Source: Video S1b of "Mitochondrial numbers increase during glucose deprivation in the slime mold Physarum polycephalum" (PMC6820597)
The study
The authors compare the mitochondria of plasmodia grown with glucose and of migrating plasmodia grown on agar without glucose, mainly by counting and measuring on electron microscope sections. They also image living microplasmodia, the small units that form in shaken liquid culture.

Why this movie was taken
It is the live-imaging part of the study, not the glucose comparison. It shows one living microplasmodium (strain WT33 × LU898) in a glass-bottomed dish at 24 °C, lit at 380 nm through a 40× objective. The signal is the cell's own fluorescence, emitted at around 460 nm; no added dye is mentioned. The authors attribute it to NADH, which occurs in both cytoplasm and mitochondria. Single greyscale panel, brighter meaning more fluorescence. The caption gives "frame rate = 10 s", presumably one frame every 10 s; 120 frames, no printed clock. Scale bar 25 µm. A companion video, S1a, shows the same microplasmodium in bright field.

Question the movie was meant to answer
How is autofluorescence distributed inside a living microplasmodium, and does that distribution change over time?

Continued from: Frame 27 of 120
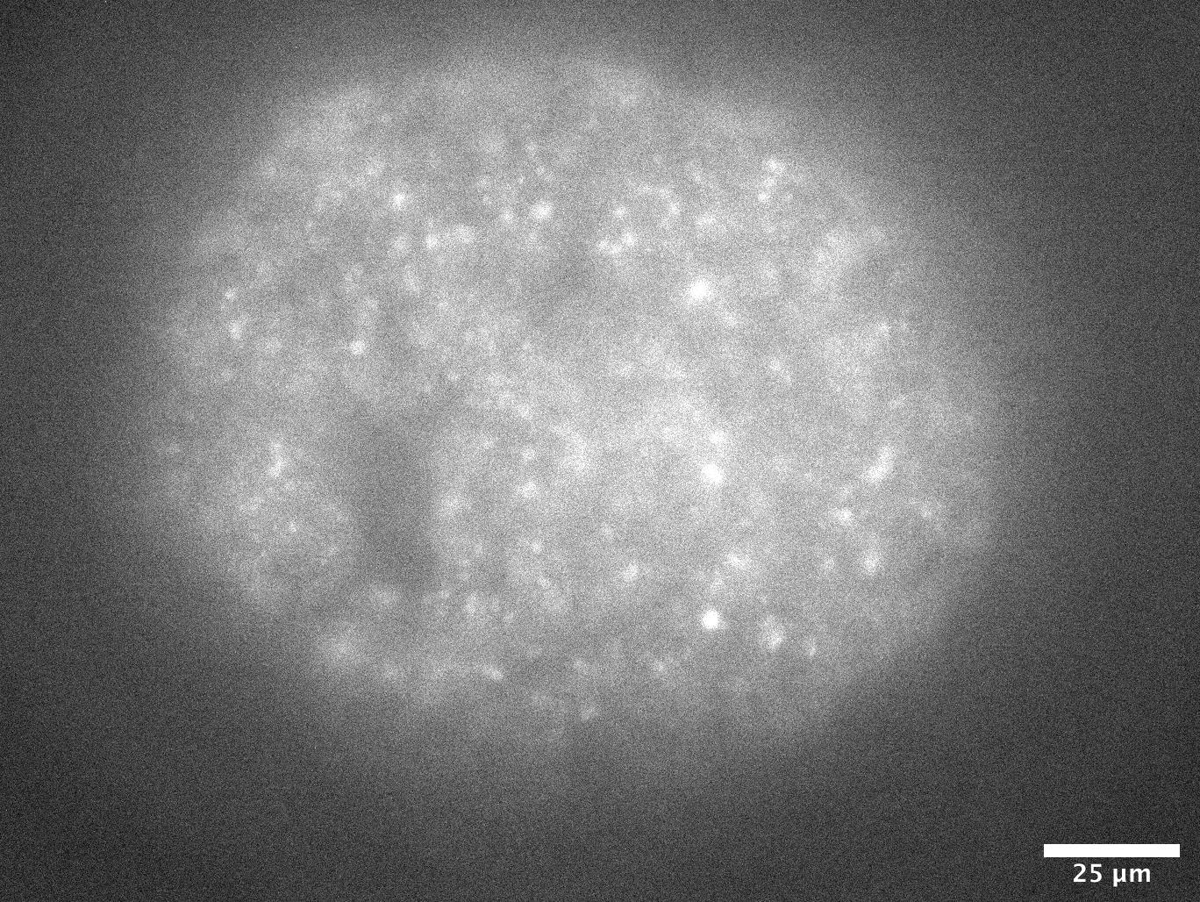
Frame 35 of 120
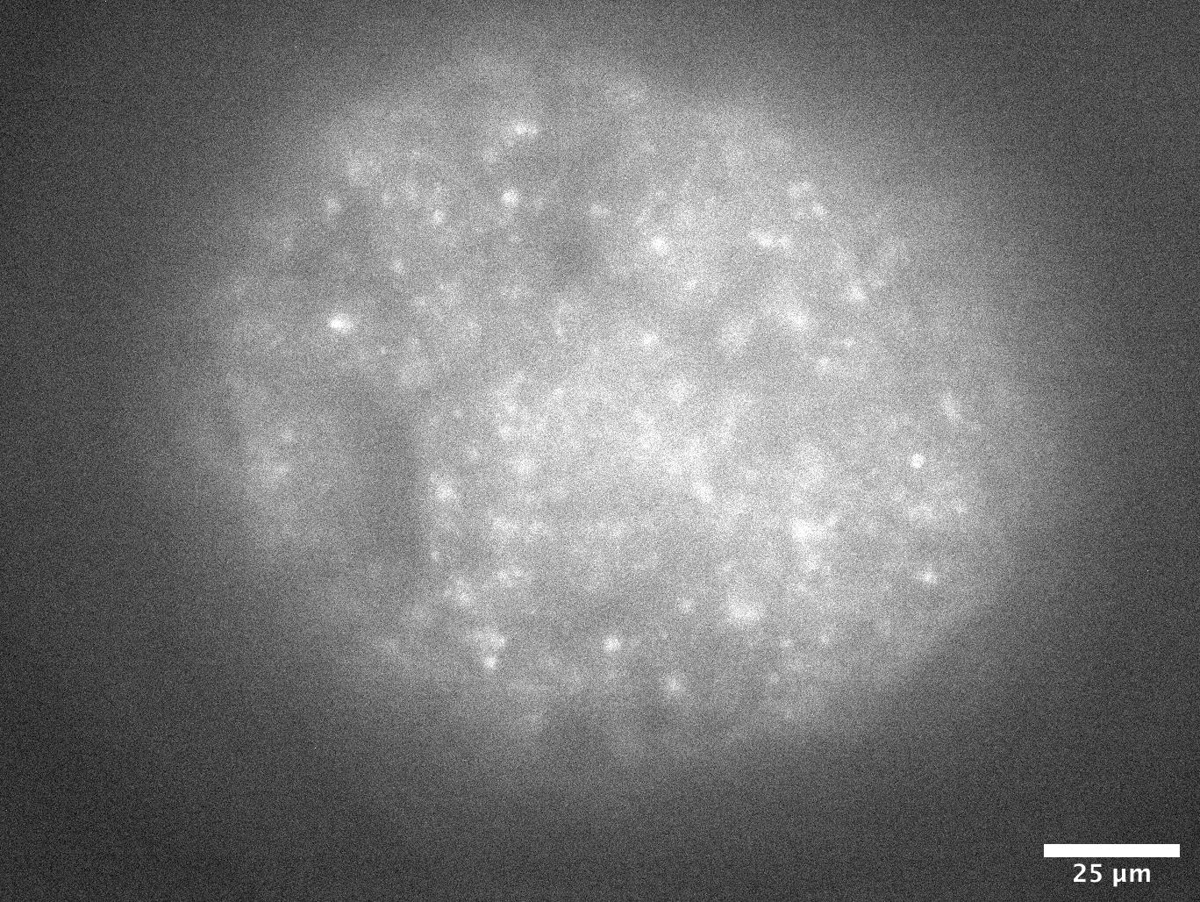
The endoplasm completes two more shuttles, so the rhythm is now repeated. The smaller lobe's side margin swells slightly, draws in about 7 µm as the larger lobe's far margin advances about 6 µm, refills, then empties again. Its fullest states are about 40 s apart, after about 50 s between the previous pair, so the rhythm is somewhat quicker than the one to two minutes usual for Physarum droplets [PMC4057197].

The smaller lobe's upper margin stays out while the side margin first retracts, and sinks furthest as the side re-expands. Frame 26 showed the same lag, so contraction probably travels along the cortex. Travelling and rotating contraction waves are known from Physarum droplets [PMC4057197] and waves along the membrane from microplasmodia [PMC6478327], but this is one focal plane. The latest lag fits too: the upper margin sinks while the side stays retracted.

What may be one granule moves about 20 µm toward that side in the last 10 s, perhaps the next refill beginning. The gap persists, its inner wall shifting only about 2 µm. The drained lobe is dim and the centre bright, so flow and thickness still explain the signal without a net NADH change.

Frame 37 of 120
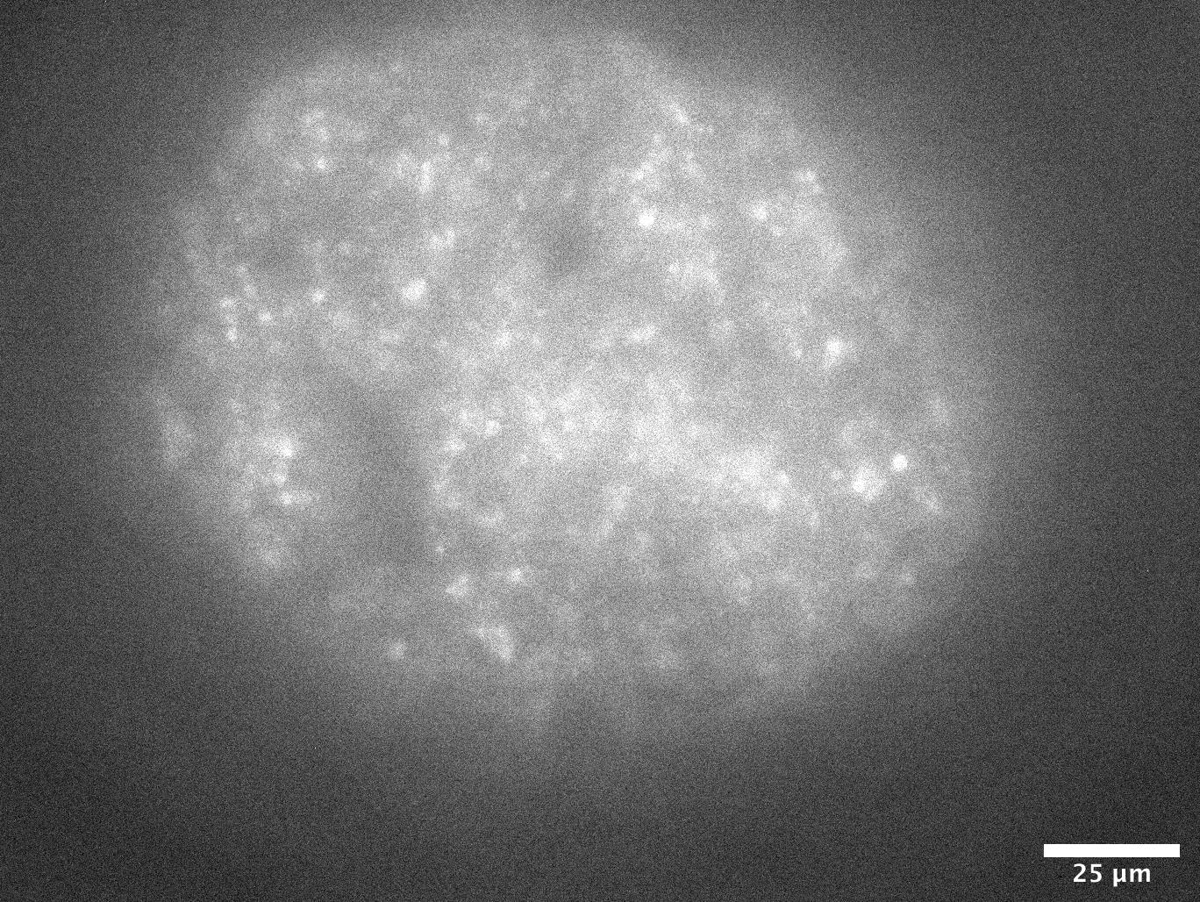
The smaller lobe refills, as its granule's movement in the last note suggested, and its cortex again yields in sequence. During the first 10 s its side margin swells by about 5 µm, its upper margin rises by about 4 µm and its bright granule travels about 15 µm toward that side. In the next 10 s side expansion slows to about 2 µm while the upper margin keeps rising by 5–6 µm. The side is nearly full before the top, which supports a contraction–relaxation wave travelling along the cortex, with a lag shorter than 10 s.

The larger lobe's far and lower outer margins draw in by about 2–3 µm in the first step and 3–5 µm in the second. Squeezing there therefore begins with the filling and strengthens, so nothing shows that the smaller lobe's cortex relaxes first.

Granules beside the dim gap move much less, so its borders remain comparatively anchored. The smaller lobe brightens as it fills and the larger lobe's rim fades, again favouring moved cytoplasm over new NADH.

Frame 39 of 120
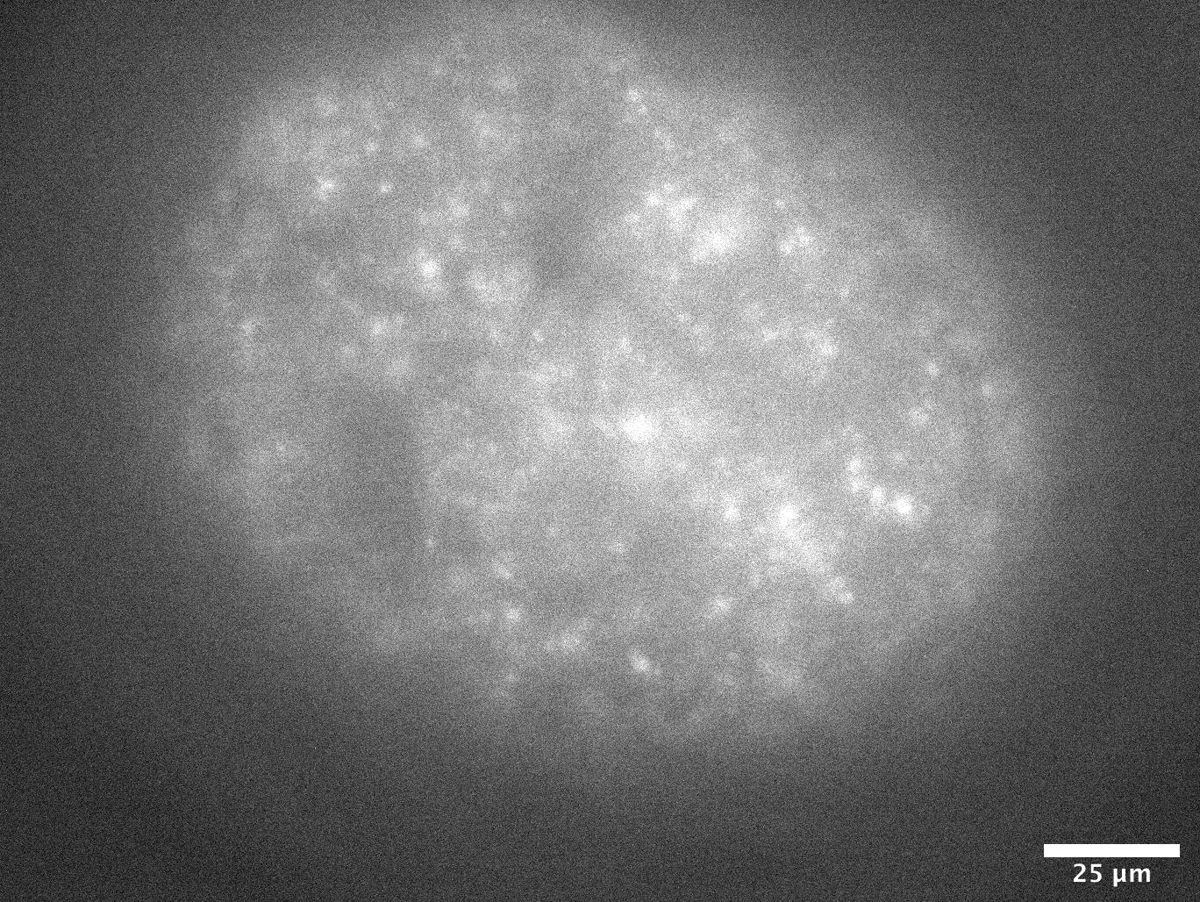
The shuttle reverses, and the smaller lobe's side now drains while endoplasm fills the larger lobe. The turn begins inside. In the first 10 s, what is probably the smaller lobe's bright granule heads about 12 µm toward the cell centre while the side margin barely moves. A broad bright cluster lies about 36 µm further on, in the larger lobe, as the side margin draws in by roughly 3 µm, but bright material was already near that place, so transport between them is a guess.

The upper margin rises for another 10 s and then begins to sink. The larger lobe's far and lower outer margins swell by about 6–8 µm in all, most in the second step, while the shoulder beside the notch hardly moves. The side is thus fullest first, the top next and the opposite lobe last, which favours a wave travelling along the cortex over two lobes simply alternating. An outer granule in the larger lobe moves about 8 µm along the rim rather than outward, so flow may circulate too.

The gap's inner wall stays put and the furrow darkens again. The smaller lobe's drained side dims, consistent with moved cytoplasm or lost focus rather than NADH oxidation.

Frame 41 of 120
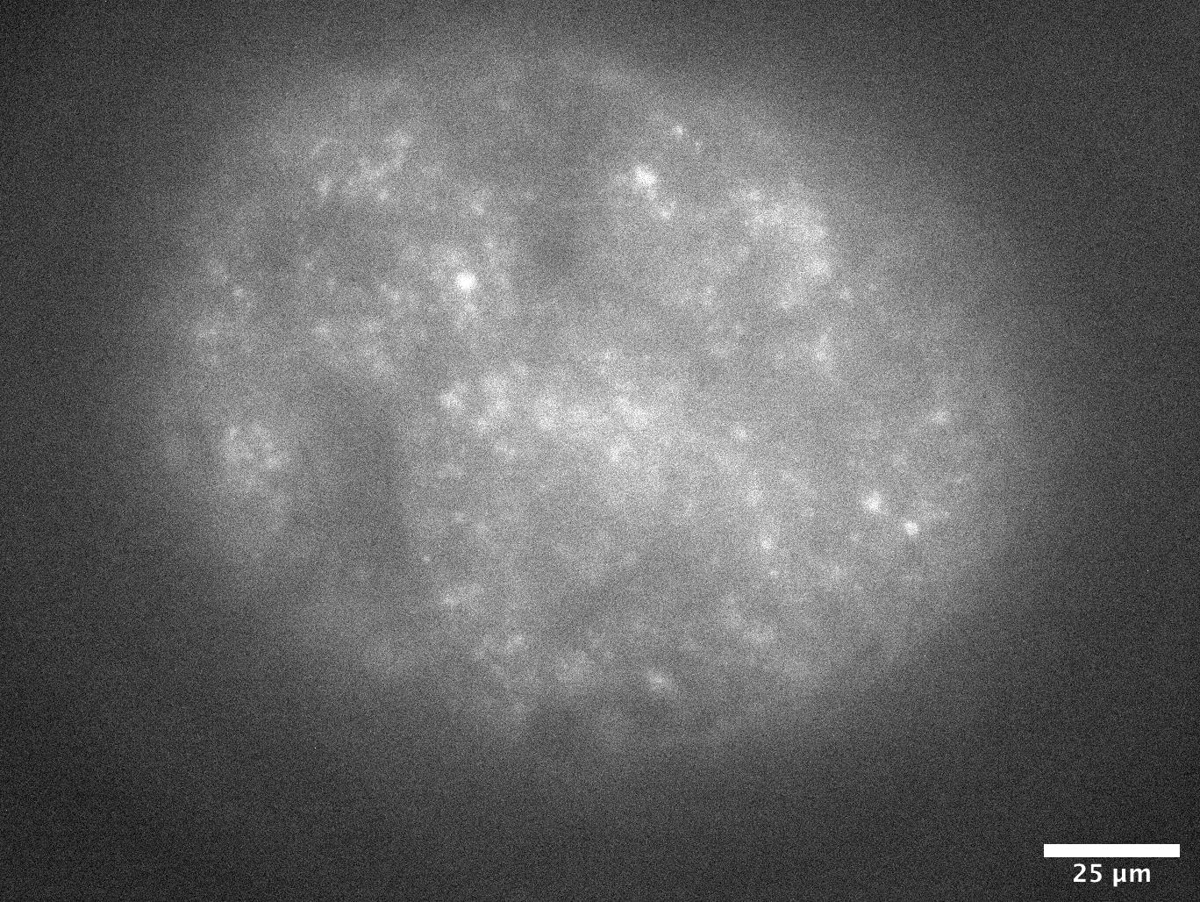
The contraction wave seems to come round again: the smaller lobe's top is squeezed while its side begins to refill. In the first 10 s the upper margin sinks about 5 µm, the side margin barely moves and the larger lobe's far margin hardly changes. The side then pushes out about 3 µm and the far margin pulls in by roughly 4 µm, while the upper margin stops sinking and, toward the side, starts to rise. The side again yields a little ahead of the top, about 40–50 s after its last refill began, supporting a travelling wave.

The bright central granule hardly moves at first, then vanishes; an intense spot about 44 µm away in the smaller lobe could be it, or a granule already there sharpening. The gap's inner wall tilts about 4 µm toward the filling side, so it is flexible rather than fixed. The furrow darkens, then fades as filling starts.

The cell dims by about 11% in the last step and the surroundings by at least as much, without a change in outline area, so lower illumination is the simplest cause. Relative to the rest of the cell, the filling side brightens and the larger lobe fades, as moved cytoplasm predicts; NADH oxidation is not needed.

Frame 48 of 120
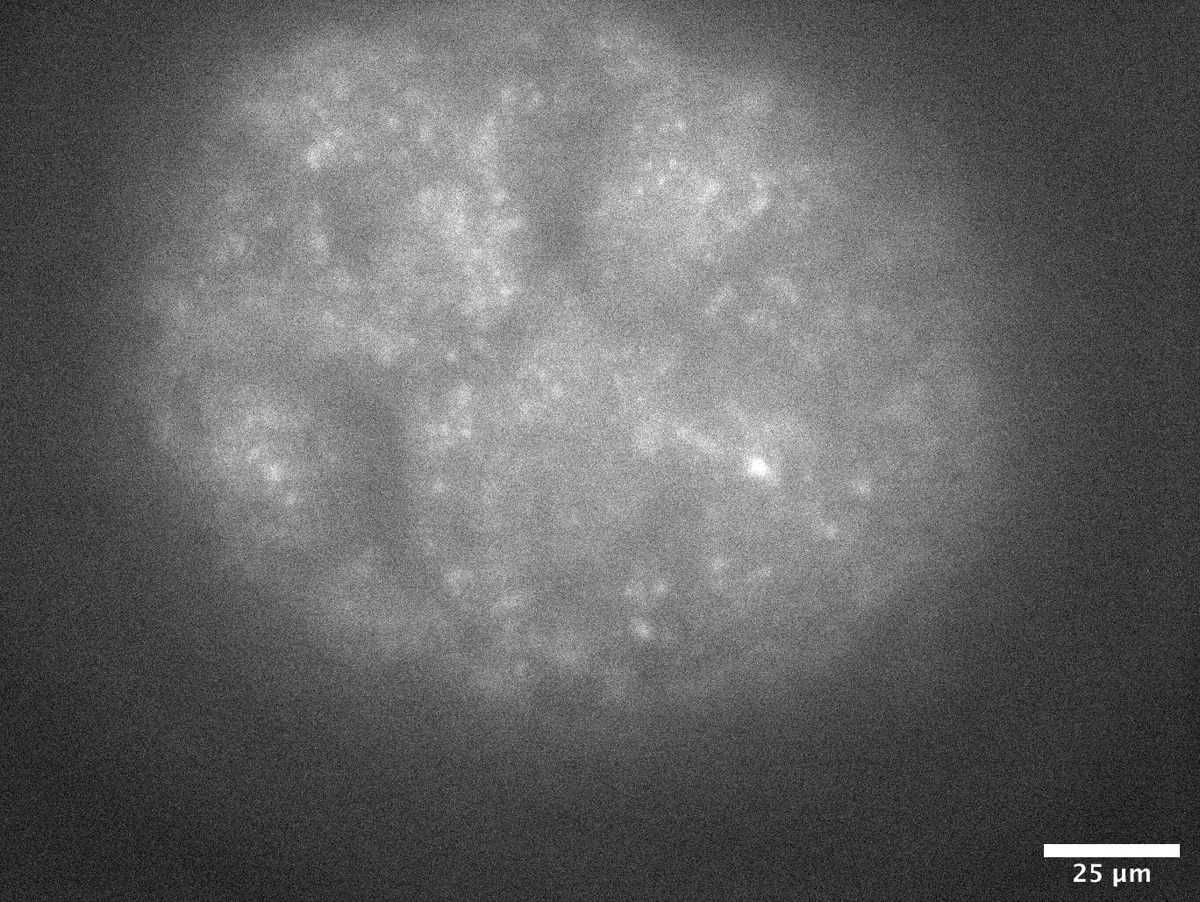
The contraction wave makes another turn around the cortex, in the same order as before. As the smaller lobe's side first draws in, its upper margin rises for about 20 s. The larger lobe's far margin is then fullest while the smaller lobe's side and top are drained. The side refills by roughly 6 µm, the far margin retracts about 8 µm 10 s later, and the top rises again. The side and top each repeat after about 50–60 s, so the period varies around 40–60 s.

Outer granules in the larger lobe follow this, drifting inward, outward about 8 µm, then inward again. In the last 10 s the cell's lower margin pulls in as the top stays out, while the gap holds position, arguing against drift. An intense granule with a faint streak appears inward of them, possibly streaming or aligned granules.

The furrow is still distinct with the smaller lobe refilled, weakening my link to draining. Brightness follows the filled side, again without a clear net NADH change.

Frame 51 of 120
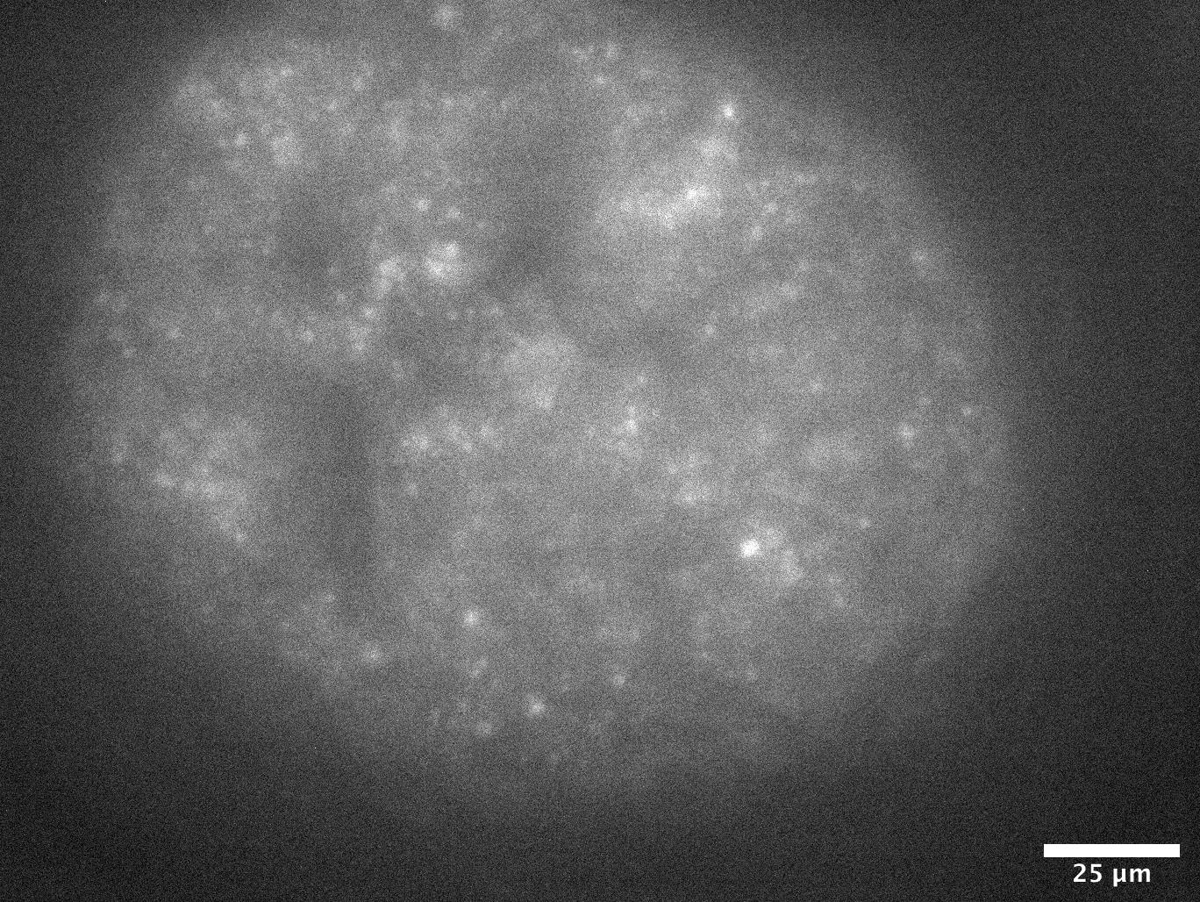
The cell now widens on nearly every visible side instead of simply trading cytoplasm between lobes, and its visible area grows by about a fifth in 30 s. The smaller lobe's side moves out about 12 µm, mostly in the middle 10 s, while the lower margin advances by a similar amount more steadily and the larger lobe's far margin by about 4 µm. The outline widens equally in the companion bright-field movie, so this is not a blur effect in the fluorescence alone. Cytoplasm probably enters this plane from above or below, as if the cortex relaxes together and the cell flattens, although a focus shift could add a little.

Real flow contributes: the intense granule stays identifiable and travels about 15 µm toward the swelling lower margin, slowing at each step, while nearby granules drift 7–9 µm the same way. The gap's inner wall moves only about 4 µm toward the smaller lobe.

My rotating wave around a two-lobed outline is therefore incomplete; contraction must also be considered in depth. Diffuse fluorescence falls by about 10% while granules stand out better, which thinning explains without NADH oxidation.

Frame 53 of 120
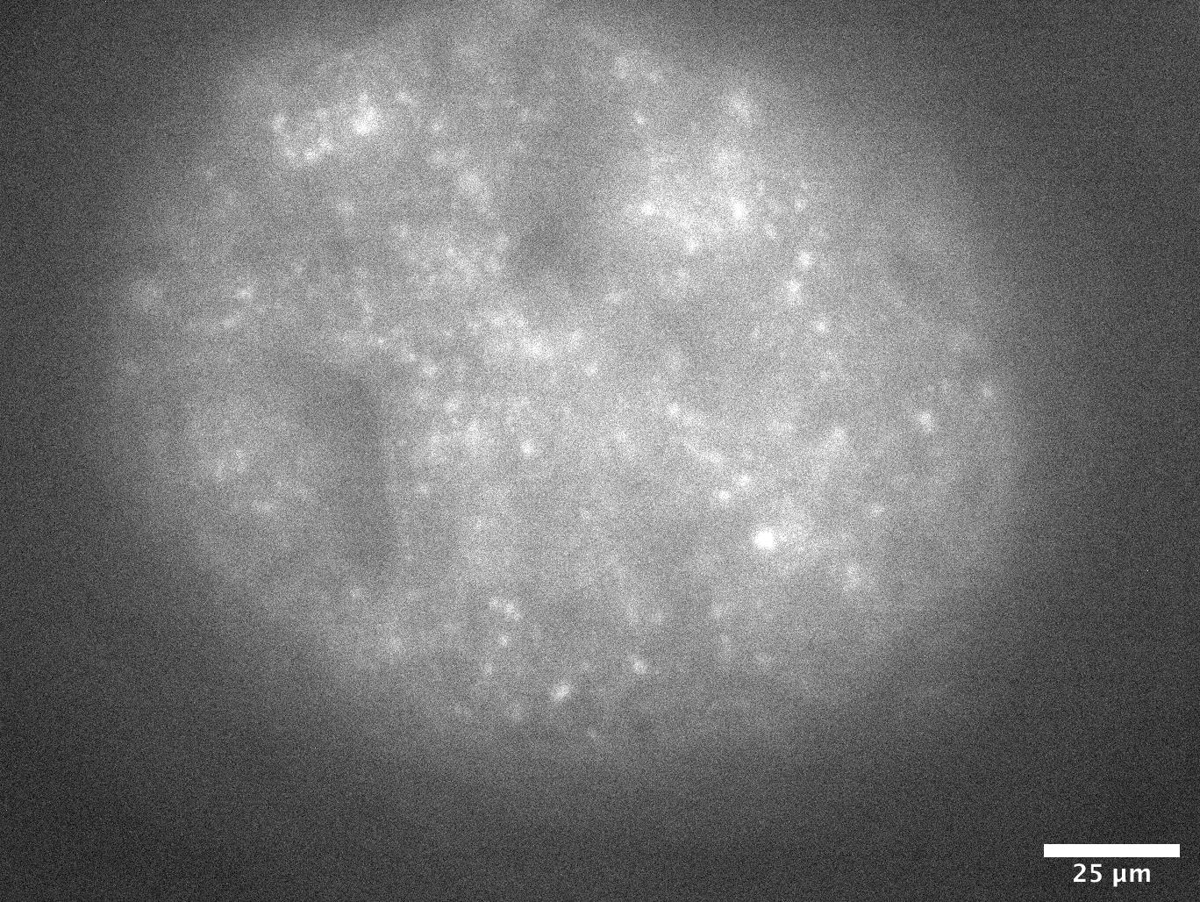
The microplasmodium tightens on most sides after its brief spread, instead of passing cytoplasm to the larger lobe. The smaller lobe's side draws in about 10 µm and its upper shoulder about 12 µm, mostly in the last 10 s, while the lower margin retracts 4–5 µm. The larger lobe's far margin creeps out 1–2 µm, then stops or turns back. The visible area falls by about a tenth, nearly all in the last step, so the cortex probably contracts together and cytoplasm leaves this plane as the cell thickens. The general widening I described lasted only about half a minute.

The intense granule nearly stalls in the first step, then turns back about 3 µm from the lower margin. Lower and outer granules, and the gap's inner wall, shift about 3–6 µm the same way, so part of this may be whole-cell displacement. The side retracts further than that, and central granule clusters break up, so local contraction and flow also contribute.

Fluorescence jumps by nearly a quarter in the last step, and the surroundings brighten at least as strongly. A tenth less area would not thicken the cell that much, so stronger illumination is likely, with thickening adding to it, and no rise in NADH is needed.

